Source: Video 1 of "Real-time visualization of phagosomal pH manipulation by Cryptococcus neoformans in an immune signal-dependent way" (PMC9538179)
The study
The authors label fungal cells with a pH-sensitive dye and follow them live with macrophages derived from the human monocytic line THP-1, comparing the pathogen Cryptococcus neoformans with other yeasts and testing the effect of macrophage activation state.

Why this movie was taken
It is the representative example for the non-pathogenic yeast Saccharomyces cerevisiae (strain BY4741), used as a comparison. The yeast express cytoplasmic mCherry (red), were opsonized with human serum and carry pHrodo Green on their surface (green; non-fluorescent at neutral pH, brighter as pH falls towards 4). Grey is the transmitted-light image. Yeast were added at about one per macrophage just before imaging, at 37°C and 5% CO2 with a 40x objective. Single panel; one frame every 3 min; the printed number is time in minutes, 0 to 177. Scale bar 10 µm, as given for the matching figure stills. The macrophage activation state is not stated for this movie.

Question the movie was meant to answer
What happens to the pH around the yeast when they meet macrophages, and when does any change occur?

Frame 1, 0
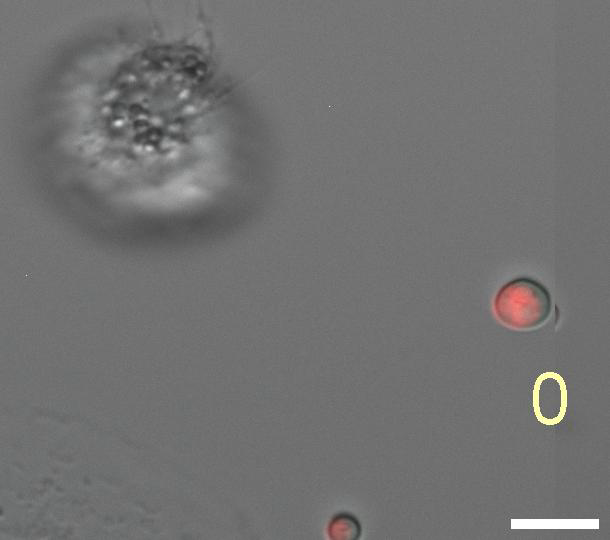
A THP-1 macrophage and the *S. cerevisiae* cells near it have not yet met, so the yeast surface is still exposed to near-neutral medium. The macrophage is tall and rounded, with a vesicle-packed cytoplasm and fine processes, probably filopodia or retraction fibres, at one edge. A faint, granular area in the opposite corner is probably the thin, spread lamella of a second macrophage. Two yeast lie free, the larger about 6 µm across. Both hold mCherry in their cytoplasm, which suggests intact cells, and neither shows a pHrodo rim, as expected for a dye that is dark at neutral pH.

In macrophages generally, serum opsonins (complement fragments and any antibody) on a yeast wall engage complement and Fc receptors, and actin pushes membrane around the particle until it seals into a phagosome. Fusion with endosomes and lysosomes then delivers V-ATPase proton pumps and hydrolases, and luminal pH falls towards 5 or lower, often within tens of minutes. Because pHrodo sits on the yeast surface, it samples the phagosome lumen, while mCherry tracks the yeast whether inside or outside. The experiment therefore asks whether, and how soon after uptake, pHrodo brightens. This frame gives the unacidified baseline.

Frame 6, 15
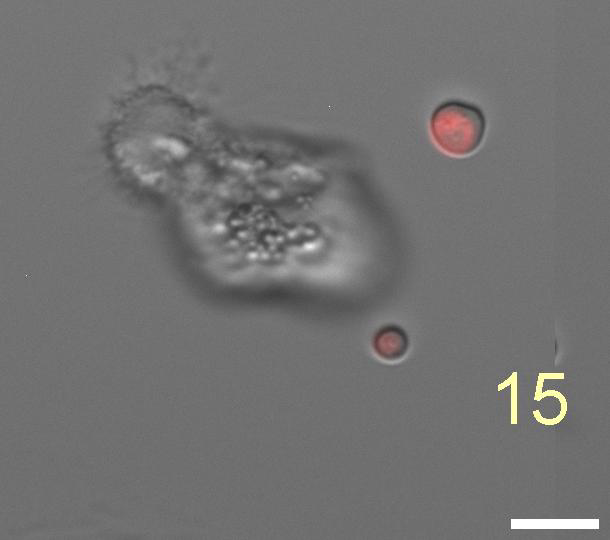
The macrophage has begun to crawl and has nearly closed the distance to the smaller yeast, but has taken up neither cell. Over 15 min it elongates from a rounded shape, its front advancing roughly 15 µm while its rear stays almost in place. By 15 min, most of the conspicuous vesicles lie in the forward body, and a neck separates it from a fringed, rounded rear. Probably, actin polymerisation pushes the front while myosin II squeezes the rear against lingering adhesions; the trailing position of the fine processes favours retraction fibres.

The yeast are non-motile, and their early displacement is drift: the smaller one moves about 30 µm in the first 6 min and the larger about 21 µm over 9 min, after which both largely settle. The macrophage therefore supplies the later approach. Complement fragments such as C5a could guide it, but one path cannot exclude random crawling.

Both yeast keep mCherry and lack a pHrodo rim, consistent with their still sitting in neutral medium.

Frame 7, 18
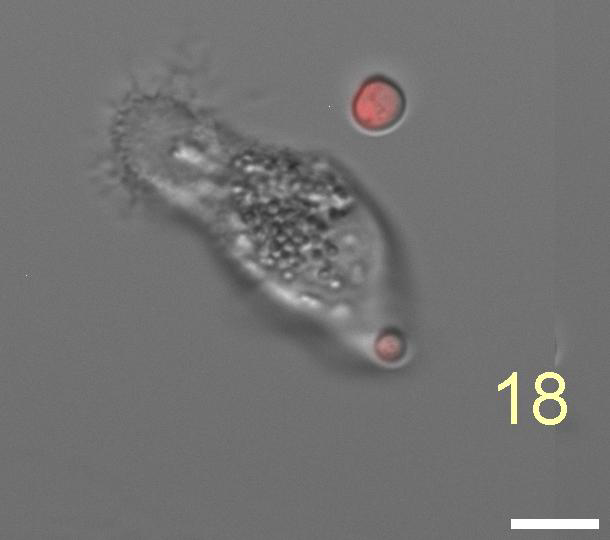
The macrophage has reached the smaller yeast: its broad front has narrowed into a tapered protrusion, extending several micrometres within 3 min, and the yeast now sits at the tip. Because this yeast has barely moved, the macrophage came to it. Opsonin receptors probably now grip the wall and focus actin assembly there, but the frame cannot tell surface binding from an open cup or a newly sealed phagosome. The yeast keeps its mCherry and shows no pHrodo signal, so contact precedes any detectable acidification; even a just-closed phagosome would probably still be near neutral.

The rear stays anchored by its fringe while the cell body slims. The vesicles look sharper, perhaps because the cell is flattening, though focus could contribute.

The larger yeast has shifted about 9 µm toward the macrophage without visible contact, so it was not firmly settled as I suggested earlier. Local flow is likely; a tether too thin to resolve is possible.

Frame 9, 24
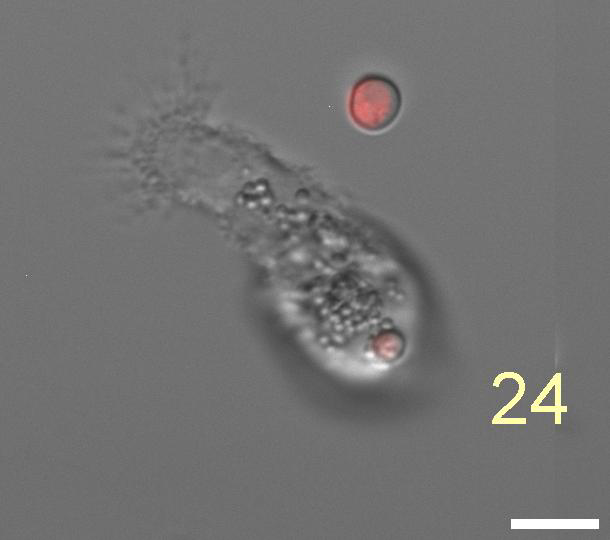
The macrophage now surrounds the smaller yeast in projection, probably by phagocytosis. The yeast hardly moves while the tapered protrusion broadens around it by 21 min; by 24 min it lies inside the cell outline, with cytoplasm visible on all sides. So the macrophage appears to have spread around its target rather than dragged it inward. Actin-driven membrane extension along opsonin-bound receptors is the likely mechanism, but this view cannot distinguish a sealed phagosome from an open cup, or from a cell lying over or under the yeast.

The vesicle-rich cytoplasm surges forward about 10 µm, faster after 21 min, bringing vesicles up against the yeast. Some may be endosomes or lysosomes able to fuse with a phagosome, though this flow may simply be locomotion. The thin, vesicle-poor rear starts to draw in but keeps its fringe, so its adhesions are only partly released.

pHrodo remains dark about 6 min after contact, so engulfment, if complete, precedes detectable acidification. The larger yeast remains free.

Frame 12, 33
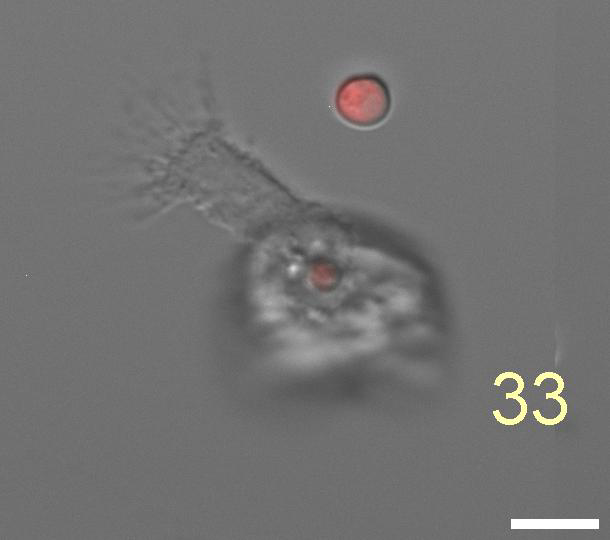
The macrophage now carries the smaller yeast inward, about 11 µm from its leading edge back toward the neck, while its front barely advances. The yeast travels fastest from 27 to 30 min, then slows. This strengthens the case for uptake, and dynein pulling a phagosome along microtubules toward the cell centre would fit. Retrograde actin flow carrying a surface-bound yeast remains possible, so sealing is still unproven. After the earlier spreading around the target, inward transport is a new step.

The cell body rounds up and broadens, probably thickening, which also blurs its vesicles. A vesicle cluster left in the rear moves forward into the body between 27 and 30 min, so vesicles and yeast converge, but no fusion is resolved. The emptied rear narrows and pulls in slightly, exposing longer fine processes, which supports retraction fibres.

No clear pHrodo rim appears about 15 min after contact, so inward transport begins before detectable acidification. The larger yeast stays free and dark.

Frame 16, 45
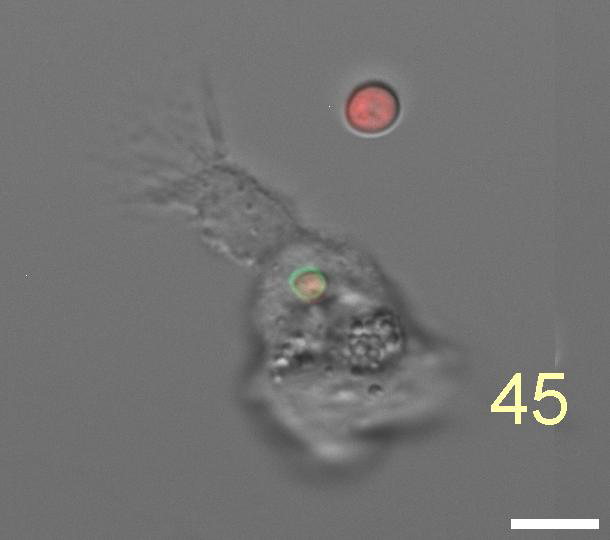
The phagosome around the smaller yeast is now acidifying. pHrodo is at most a faint rim at 39 min, remains weak at 42, then brightens clearly by 45, about 27 min after contact and 21 min after the yeast was first surrounded. This makes a sealed phagosome much more likely, since an open cup would exchange protons with the medium. V-ATPase pumping, aided by endosome and lysosome fusion, is the probable cause. The free yeast stays dark, arguing against acidification of the medium. The rim's uneven brightness may reflect patchy labelling or movement between channel exposures. mCherry persists, so the yeast is not visibly breaking down.

Inward transport has largely ended, with the yeast shifting only about 2 µm either way near the neck. The conspicuous vesicles gather into clusters nearer the front, one several micrometres from the yeast, weakening my suggestion that they converge on it; fusing compartments may be too small to resolve. Meanwhile, the macrophage extends a vesicle-poor front and shortens its rear, so it keeps migrating while the phagosome matures.

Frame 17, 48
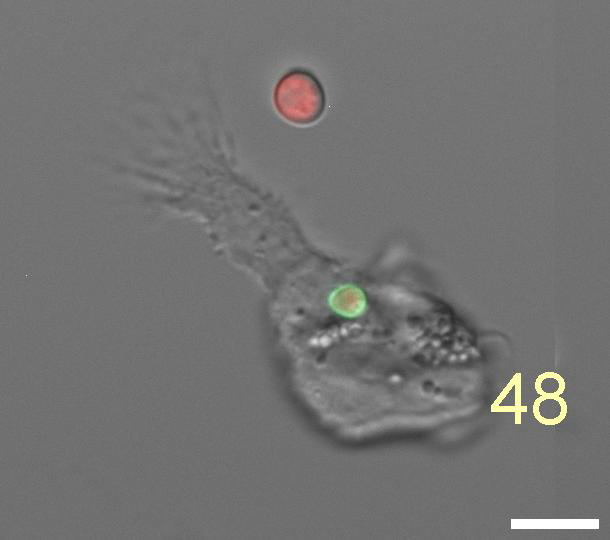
The phagosome continues to acidify: within 3 min the pHrodo signal roughly doubles, from an uneven rim to a bright, almost continuous ring around the smaller yeast. Continued V-ATPase pumping as the phagosome matures would explain this, although brightness alone gives no absolute pH. The fuller ring also makes patchy labelling a less likely cause of the earlier unevenness; movement between channel exposures fits better. mCherry in the yeast's core is as strong as at 45 min; its edges only look weaker where the stronger pHrodo signal overlies them, so there is no sign of yeast damage.

The macrophage body swings sideways, carrying the phagosome about 5 µm and the larger vesicle cluster about 8 µm. The phagosome therefore probably moves largely with the cytoplasm. The front is now broad with folded margins, probably actin-driven ruffles, while the rear stretches into a thinner tail still held by its fringe.

The free yeast drifts about 8 µm the other way, past the tail, and remains pHrodo-dark, so acidification stays confined to the internalised yeast.

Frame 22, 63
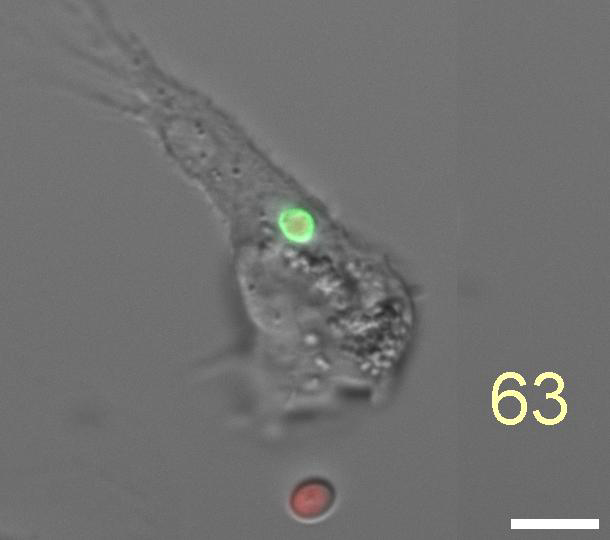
The phagosome nears the end of its acidification. pHrodo climbs from 48 to 57 min at a slowing rate, then gains only about 5% by 63, leaving an intense ring 45 min after contact. V-ATPase pumping and proton leak are probably approaching balance; the brightest parts of the ring now exceed the display range, so a small further fall in pH could be hidden. mCherry persists inside but its core is roughly a quarter dimmer than at 48 min, while the free yeast stays steady to 60. Overlying pHrodo or a depth shift could cause this, so it does not show lysis.

The macrophage keeps its polarity while its front repeatedly remodels, tapering by 54 min, spreading into a broad ruffle at 57 and rounding up at 60, probably by alternating actin protrusion and contraction. Its body carries the phagosome about 8 µm forward by 60 min, while the tethered tail thins and follows more slowly. The two vesicle clusters loosen into a band beside the phagosome, allowing possible lysosome delivery, but no fusion is resolved.

The whole cell's jump after 60 min is a shift of the imaged field, not migration, so the pHrodo-dark yeast ahead, smaller than the earlier free one, is probably a different cell newly brought into view.

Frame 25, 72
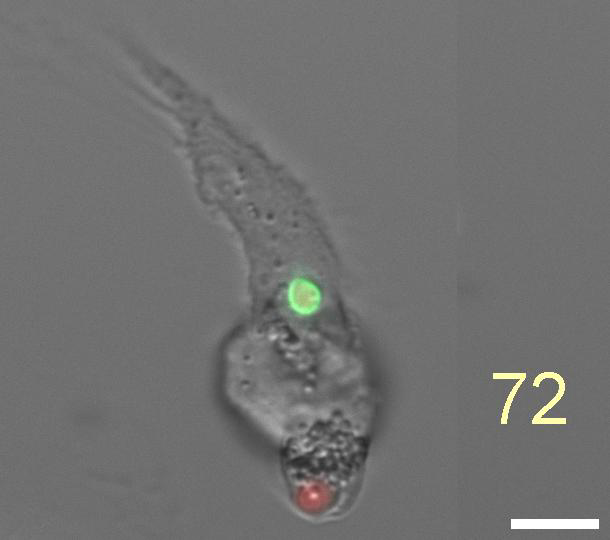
The macrophage has reached a second yeast and, by 72 min, surrounds it in projection, so carrying an acidified phagosome does not stop it engaging new prey. The yeast stays put while the ruffled front smooths at 66 min, sends out-of-focus lobes, probably raised pseudopods, around it at 69, then forms a narrow protrusion extending beyond it by 72. Again the macrophage extends around its target, probably through opsonin receptors and actin, though sealing is unproven.

The second yeast keeps its mCherry and remains pHrodo-dark while the first stays intensely bright. Within one macrophage, low pH is therefore local to the older phagosome, and the new compartment, if closed, has not detectably acidified.

Vesicles regroup, with a dense cluster moving about 5 µm after 69 min to lie behind the new yeast; cytoplasmic flow or lysosome delivery could explain this. The older phagosome advances about 8 µm, mostly in the last 3 min, as the body surges forward and the tail draws in.

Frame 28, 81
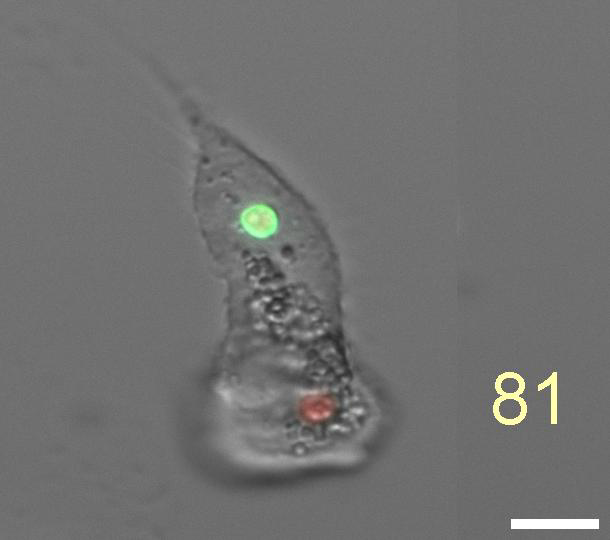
The macrophage now draws the second yeast rearward by about 10 µm, fastest between 75 and 78 min, repeating the transport seen with the first. Roughly half of this is the narrow protrusion collapsing back as a broad ruffle replaces it, but the yeast also ends up deeper, about 7 µm behind the front edge compared with 2 to 3 µm at 72. Uptake is therefore more likely, with dynein or retrograde actin flow as possible drivers.

By 78 min vesicles lie on both sides of this yeast, so endosomes or lysosomes could reach it, though no fusion is resolved. It keeps its mCherry and stays pHrodo-dark to 78, with at most a diffuse trace at 81, about 9 min after being surrounded. That trace is about as weak as the first yeast's at 39 min, so acidification may just be starting.

The older phagosome stays intensely bright, so it remains acidic. After a brief forward shift to 75 min, it moves about 13 µm rearward. The nearby vesicles move back too and join the front cluster in a long trail, suggesting shared cytoplasmic flow or microtubule transport. The tail keeps thinning.

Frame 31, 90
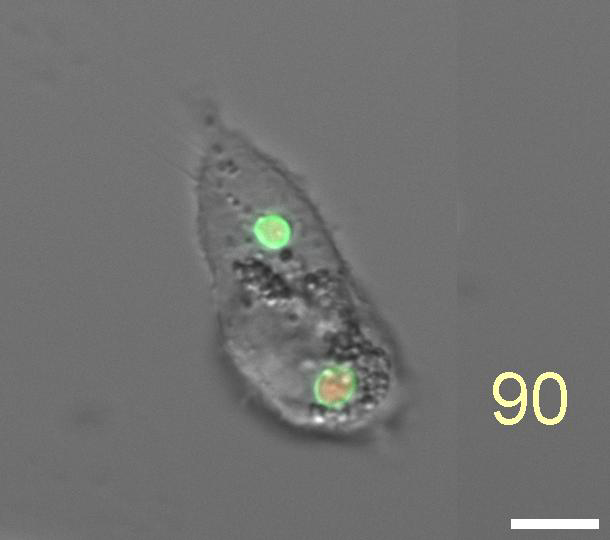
The second yeast's compartment is now acidifying, so this macrophage repeats the sequence of surrounding its prey, carrying it inward and then lowering the pH. After the trace at 81 min, a faint pHrodo rim is plain at 84, about 12 min after the yeast was surrounded, and becomes a nearly continuous ring by 87 to 90, 15 to 18 min after. The first yeast took 15 min to a faint signal and 21 to a clear one, so this compartment acidifies somewhat sooner, if both sealed when they looked surrounded. Sealing is now likely, with V-ATPase the probable proton source. The older ring remains much brighter, which fits two phagosomes at different stages, though dye loading may differ. mCherry persists; its paler look probably reflects pHrodo overlap.

Vesicles press against the new phagosome as pHrodo rises, which would permit lysosome delivery, but no fusion is resolved. Inward transport nearly stops after 84 min. Meanwhile, the macrophage withdraws its broad ruffle and most of its thin tail, becoming a compact teardrop, probably as protrusion pauses and rear adhesions release.

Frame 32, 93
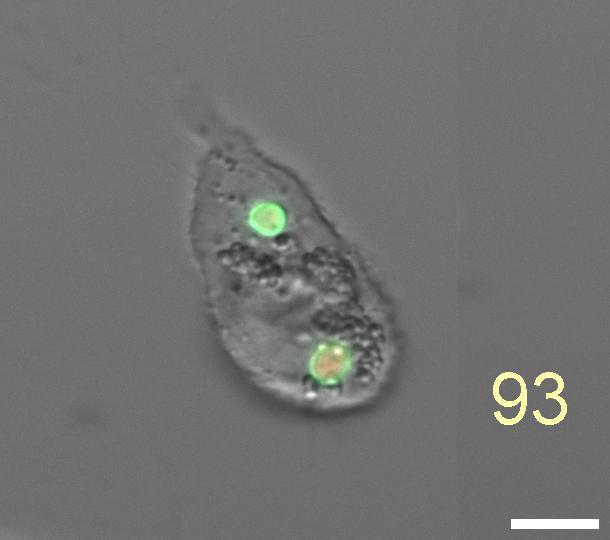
The new phagosome keeps acidifying while the macrophage contracts. The pHrodo ring around the second yeast becomes somewhat thicker and brighter over 3 min, a modest gain that fits continued V-ATPase pumping. It is still dimmer than the older ring, which stays intense, so that phagosome appears to be holding its low pH. Both yeast keep mCherry, with no visible sign of lysis.

The front pulls back about 3 µm and the rear broadens around the remaining tail stub, making the cell shorter and wider. Actomyosin contraction without new protrusion would explain this. The second yeast moves rearward by nearly the same amount and stays equally far from the front edge, so the retracting body probably carries it, without further inward transport. The older phagosome shifts less, about 1.6 µm, as expected if the cytoplasm is being compressed lengthwise.

Vesicles remain packed beside the newer phagosome and gather into denser clusters near the older one, but no fusion is resolved.

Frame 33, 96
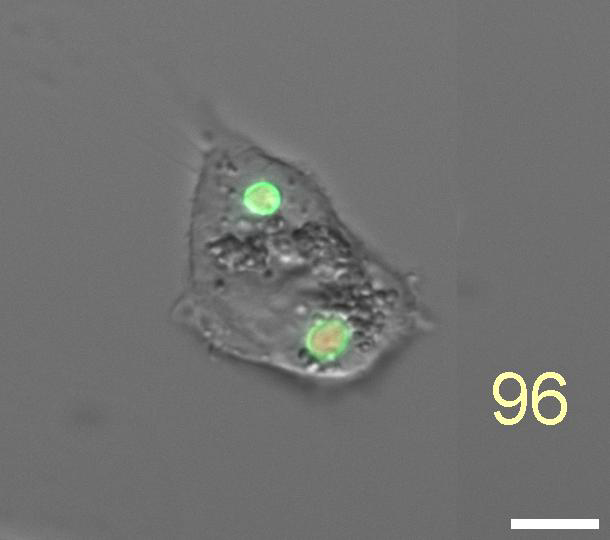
The macrophage is giving up its single front and starting to probe sideways. The old leading edge withdraws another 3 to 4 µm toward a nearly stationary rear, while small, thin protrusions appear at both front corners and change the teardrop into a broad wedge. New actin assembly at the flanks as myosin II contracts the old front would explain this, and the cell may be preparing to turn, though neither protrusion yet dominates.

Both phagosomes move 2.5 to 3 µm rearward and stay roughly 18 µm apart, with the vesicle clusters shifting alongside. Unlike the lengthwise compression I suggested for the last interval, the cell interior now appears to move largely as a unit.

The newer phagosome goes on acidifying through this reshaping: its pHrodo signal gains about another tenth in 3 min, nearly as much as in the previous interval, although its ring stays dimmer than the older one. The older ring is intense and unchanged, so that phagosome appears to hold its low pH. Both yeast retain mCherry.

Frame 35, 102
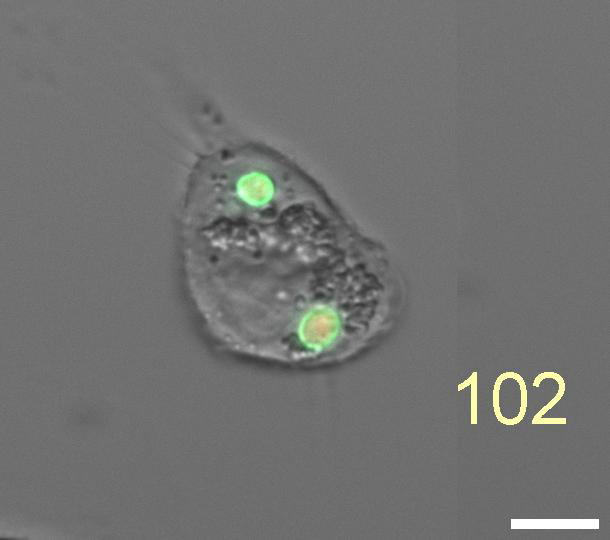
The macrophage abandons the turn I suggested and rounds up: neither side protrusion becomes a new front. One flank protrusion is gone by 99 min, while the other briefly spreads into a folded, ruffled sheet, then collapses by 102 into a smooth edge with a thin margin. Short-lived actin assembly without lasting adhesion would explain this. The old front withdraws about 1.5 µm, leaving faint fine lines ahead of it, probably retraction fibres still stuck to the substrate.

Both phagosomes move about 1.5 µm rearward and remain about 17 µm apart with vesicles alongside, so the interior still travels as a unit. A few dark granules now lie farther out in the tail stub; cytoplasm may be flowing back into it, but reversal of polarity is not established.

The newer phagosome is still acidifying, but more slowly: its pHrodo signal gains about 10% over 6 min, roughly half the previous rate, and its ring stays dimmer than the older one. The older ring holds steady, so that phagosome remains acidic. Both yeast retain mCherry and their shape, with no visible lysis.

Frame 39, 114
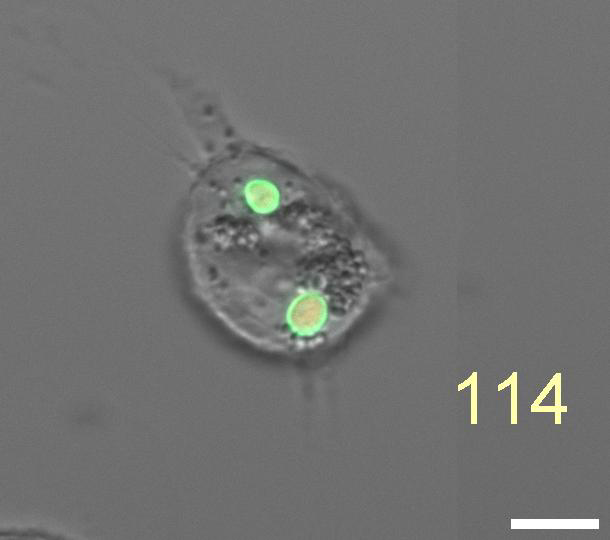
The macrophage contracts into a rounder, probably taller cell while both phagosomes stay acidic. Its old front draws back about 1.5 µm, leaving clearer retraction fibres. The phagosomes come about 3 µm closer, mostly between 105 and 108 min, so the interior no longer moves as a unit. Cortical actomyosin contraction compressing the cytoplasm lengthwise would explain this, though active transport could contribute.

Protrusion continues without commitment: one flank forms a point at 105 min, a folded ruffle at 108 and smaller projections afterwards, while a thin fan beside the tail stub lasts only one frame. By 114 more granules lie in the tail, so cytoplasm or vesicles may be entering it, but the body does not follow.

The newer phagosome's pHrodo signal stops climbing at about 105 min, some 24 min after its first trace, so its pH has probably settled; the older ring stays intense. A free yeast drifting past at 108 has mCherry but no pHrodo signal, confirming that low pH remains confined to internalised yeast. Both internalised yeast remain mCherry-positive and intact.

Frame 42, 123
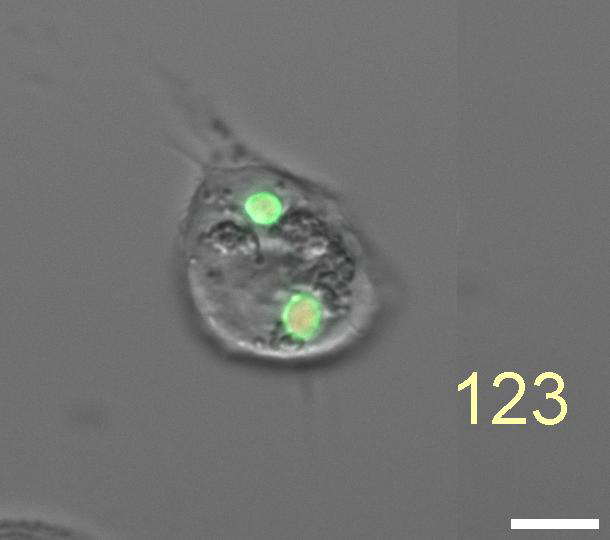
The macrophage resumes pulling in its rear while both phagosomes stay acidic. The rear body edge advances about 2 µm, the tail stub narrows, and its granules shift about 2 µm toward the body, so the cytoplasmic inflow into the tail I suggested at 102 and 114 min now looks unlikely. The old front barely moves, and the flank only flickers between point, smooth edge and ruffle before ending with a broader clear margin. Actomyosin contraction against remaining tail adhesions would explain this, without a committed new front.

The older phagosome moves with the rear, bringing the two about 1 µm closer. Vesicles stay packed near both, and a thin curved process extends from one cluster by 120 min, perhaps a tubular endosome or lysosome, but no fusion is resolved.

pHrodo shows no new step. The newer ring looks more diffuse, probably because that yeast has shifted in depth, so it does not establish a pH change. Both yeast keep mCherry, with no visible lysis.

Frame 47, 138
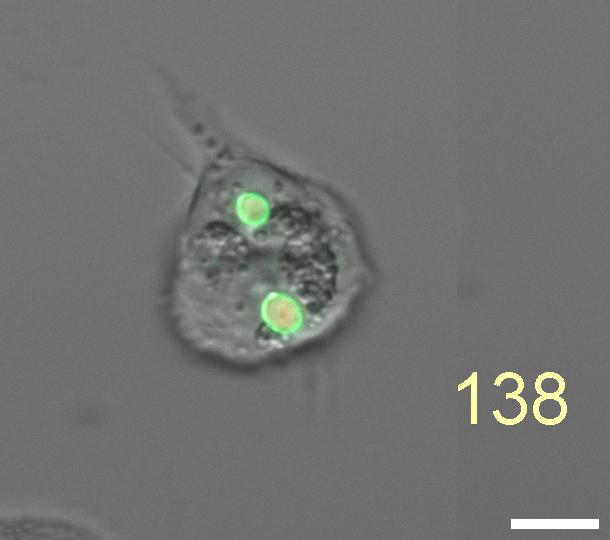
The macrophage holds both phagosomes at low pH while the rear retraction I noted at 123 min stalls. Its tail stays attached with granules still inside, and the body becomes slightly longer and wider, mainly toward one flank by 138 min, so contraction has probably eased and the cell is re-spreading a little. The other flank throws up a folded ruffle at 129 min that is gone by 132, another brief actin protrusion that does not become a front.

Both pHrodo rings remain bright but grow crisper, the newer one from 132 min. This fits yeast shifting in depth or focus, as suspected earlier, rather than a new pH step. The newer phagosome moves about 2 µm sideways, mostly after 132 min, with vesicles still packed beside it.

From about 132 min, weak pHrodo patches appear away from both yeast, among the vesicle clusters and along one flank, in cytoplasm that was dark before, and by 138 they are several times stronger than at 123. pHrodo is dark at neutral pH, so dye-bearing wall material has probably left a phagosome and reached other acidic compartments; macrophage autofluorescence is a less likely alternative. Both yeast retain mCherry and their shape, so neither shows lysis.

